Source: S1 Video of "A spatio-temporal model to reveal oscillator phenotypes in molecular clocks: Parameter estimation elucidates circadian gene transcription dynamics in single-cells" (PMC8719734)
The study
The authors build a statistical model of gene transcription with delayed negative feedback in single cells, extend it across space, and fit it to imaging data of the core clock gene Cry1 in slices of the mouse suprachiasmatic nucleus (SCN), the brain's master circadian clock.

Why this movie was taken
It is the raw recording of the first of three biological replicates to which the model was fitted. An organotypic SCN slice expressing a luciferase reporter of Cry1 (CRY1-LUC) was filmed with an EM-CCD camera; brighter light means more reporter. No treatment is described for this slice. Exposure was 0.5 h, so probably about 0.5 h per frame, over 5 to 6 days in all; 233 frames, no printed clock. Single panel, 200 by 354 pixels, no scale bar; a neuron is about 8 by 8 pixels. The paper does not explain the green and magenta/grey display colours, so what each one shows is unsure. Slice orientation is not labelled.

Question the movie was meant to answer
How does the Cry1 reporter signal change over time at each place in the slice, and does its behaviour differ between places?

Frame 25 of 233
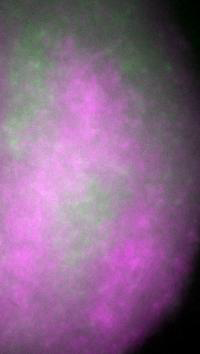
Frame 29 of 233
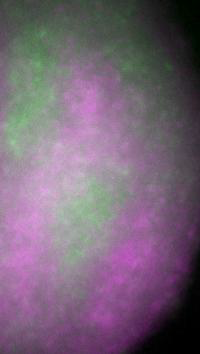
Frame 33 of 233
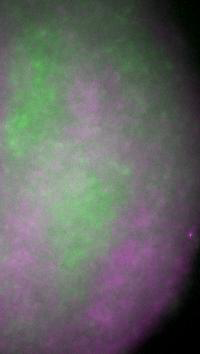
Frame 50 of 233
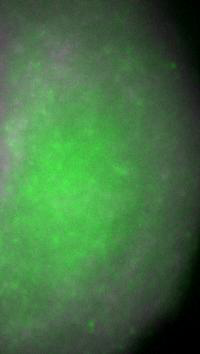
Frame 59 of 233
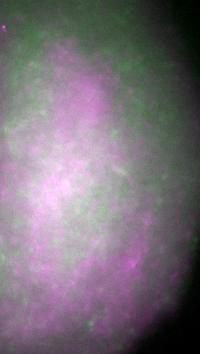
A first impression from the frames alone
The second signal beside the early pole runs about 9 h ahead of the core, while CRY1-LUC there leads by only 1 to 2 h. Seen: beside the early pole the second layer crests near frames 36, 83, 131, 178 and 226. In the core it crests near 54, 102, 148 and 196. The luciferase crests of the two places differ by only about 0.5 to 1.5 h. In the core the second signal leads luciferase by about 5 h, but beside the pole by about 13 h, which is close to local antiphase. The same relation recurs in every cycle. Inference: the clock-to-output phase relation is not the same everywhere, so the phase of this signal cannot be predicted from local Cry1 phase. Possible causes are a different neuron class, tissue just outside the SCN with inverted activity, or a large astrocyte contribution. From other work, SCN astrocyte calcium peaks roughly opposite to neuronal calcium. The reporter's identity and the slice orientation are unknown.

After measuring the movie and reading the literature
Edge strip of brain clock runs hours early
In one of three slices of the mouse brain clock, a small strip at the upper inner edge lights up in a second (probably calcium) signal about 9 hours before the core, but its clock-gene light is also hours early once glow from neighbours is allowed for, so the apparent mismatch is largely overstated.

The SCN keeps daily time with a wave of clock-gene activity that usually starts at its upper inner edge. This movie carries luciferase for Cry1 (red and blue, identical) and a separate green layer that the text I read does not explain. In the core, green precedes luciferase by about 5 h with a short peak and long trough, as neuronal GCaMP does relative to Cry1-luc. That green is neuronal calcium is inference.

The observation is real, in one of three slices. A strip at the upper-left edge crests in green at frames 35, 83, 131, 178 and 225, against 54, 102, 148 and 196 in the core: about 9 h early in 4 of 4 cycles. Raw luciferase there is only 0.5-1.5 h early. None of 150 patches of the same shape elsewhere has so long a raw lag. Drift and saturation are small. A simple rectangle shows two green humps, so the outline matters.

The interpretation only partly survives. Edge luciferase includes glow from the brighter core. Around each trough the strip gains 13-16 units of raw light in eight frames while the core and a lateral edge lose light; none of 80 other patches does this in all four troughs. The strip's own clock is therefore early. Its lead is uncertain: about 6 h after background subtraction, 4-4.5 h by a glow fit that is not specific, and between 1.6 and 8.4 h depending on the glow removed. The lag falls from 13 h to about 7.5 h by crests, against 5 h in the core. I do not claim the remaining difference: by acrophase the strip's 9.6 h is matched by 38 of 150 other patches with lags of 8.5-15 h. Near-antiphase to the local clock is not established.

The sister slices do not show the strip in raw green. After subtraction S3 has a faint counterpart and S2 none.

The source paper models luciferase only. Supplementary Fig C plots an early band at this place in replicates 1 and 3 although its caption says little to no spatial structure. Figs 1, 2, 5, 6 and S1 Figs A, B and F show no green layer.

The nearest paper is close: with PER2::LUC and GCaMP3, a minority of dorsomedial cells in some slices stably had calcium nearly antiphase to PER2. An early dorsomedial lip is also known. What is left is a Cry1-luc example and a caution that core glow can hide an early local clock. Cell type, tissue border and cause are untested.

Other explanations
1. True local antiphase of output with an almost unshifted Cry1 clock (the reader's reading): about 0.15. For: raw lag outside all 150 other patches; PER2 precedent. Against: raw strip luciferase rises early in 4 of 4 troughs.
2. Astrocyte calcium: about 0.1. For: antiphasic to neuronal calcium in print. Against: core green has the neuronal phase and shape; it would not by itself explain early local luciferase. Not testable here.
3. Tissue just outside the SCN: a variant of the leading reading, perhaps 0.3 within it. For: a weak green rhythm at the top margin crests at 33, 81, 129, 175, 223; the strip lies at the luciferase border. Not separable without stains.
4. Artefact of motion, focus, saturation or bleed: less than 0.05. Focus was judged only through texture. Background subtraction itself can invert phase at edges (18 of 80 other patches had local luciferase more than 6 h off), so the raw luciferase rise, not the subtraction, carries the argument.

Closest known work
PMC5562299 (eNeuro 2017, opened by passages), nearest: GCaMP3 in PER2::LUC slices; a minority of dorsomedial cells, in some slices, stably had calcium antiphase to or lagging PER2, most cells leading by 4-6 h. Same: place, small size, only some slices, stability, raw phase relation. Differs: PER2 not Cry1; they attribute it to calcium and not PER2 phase, whereas here local luciferase is also early. Left as new: a Cry1-luc example and that caveat.
PMC7341843 (Nat Commun 2020, opened by passages): early dorsomedial lip in Per2::Luciferase and an early calcium rise in a few lip VPAC2 cells. Differs: no local lag for the lip in passages read.
PMC3666084 (Neuron 2013, opened by passages): GCaMP3 with Cry1-luc, 5.5 h lag, calcium wave starting dorsomedially. Differs: no 9 h early strip in passages read.
PMC5376383 (Neuron 2017, opened by passages): antiphase astrocyte calcium. Differs: astrocyte reporter.

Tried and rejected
Looser rectangle: two-humped green. Raw phase maps: no inverted region in S2 or S3. Per-spot phases: 26 of 115 rhythmic spots near antiphase, many far from the strip and possibly dark gaps between cells, so not used. S2 bandpassed mask: 0.7 units, no match, negative. Lateral edge control: no early luciferase, green in core phase. Early-copy fit as evidence: not specific (64 of 80 patches); in S3 it gives 4.5 h (rms 9.6 to 4.1), in S2 3.5 h with almost no early component (0.05). Excess local lag as a finding: dropped, within the spread of other patches.

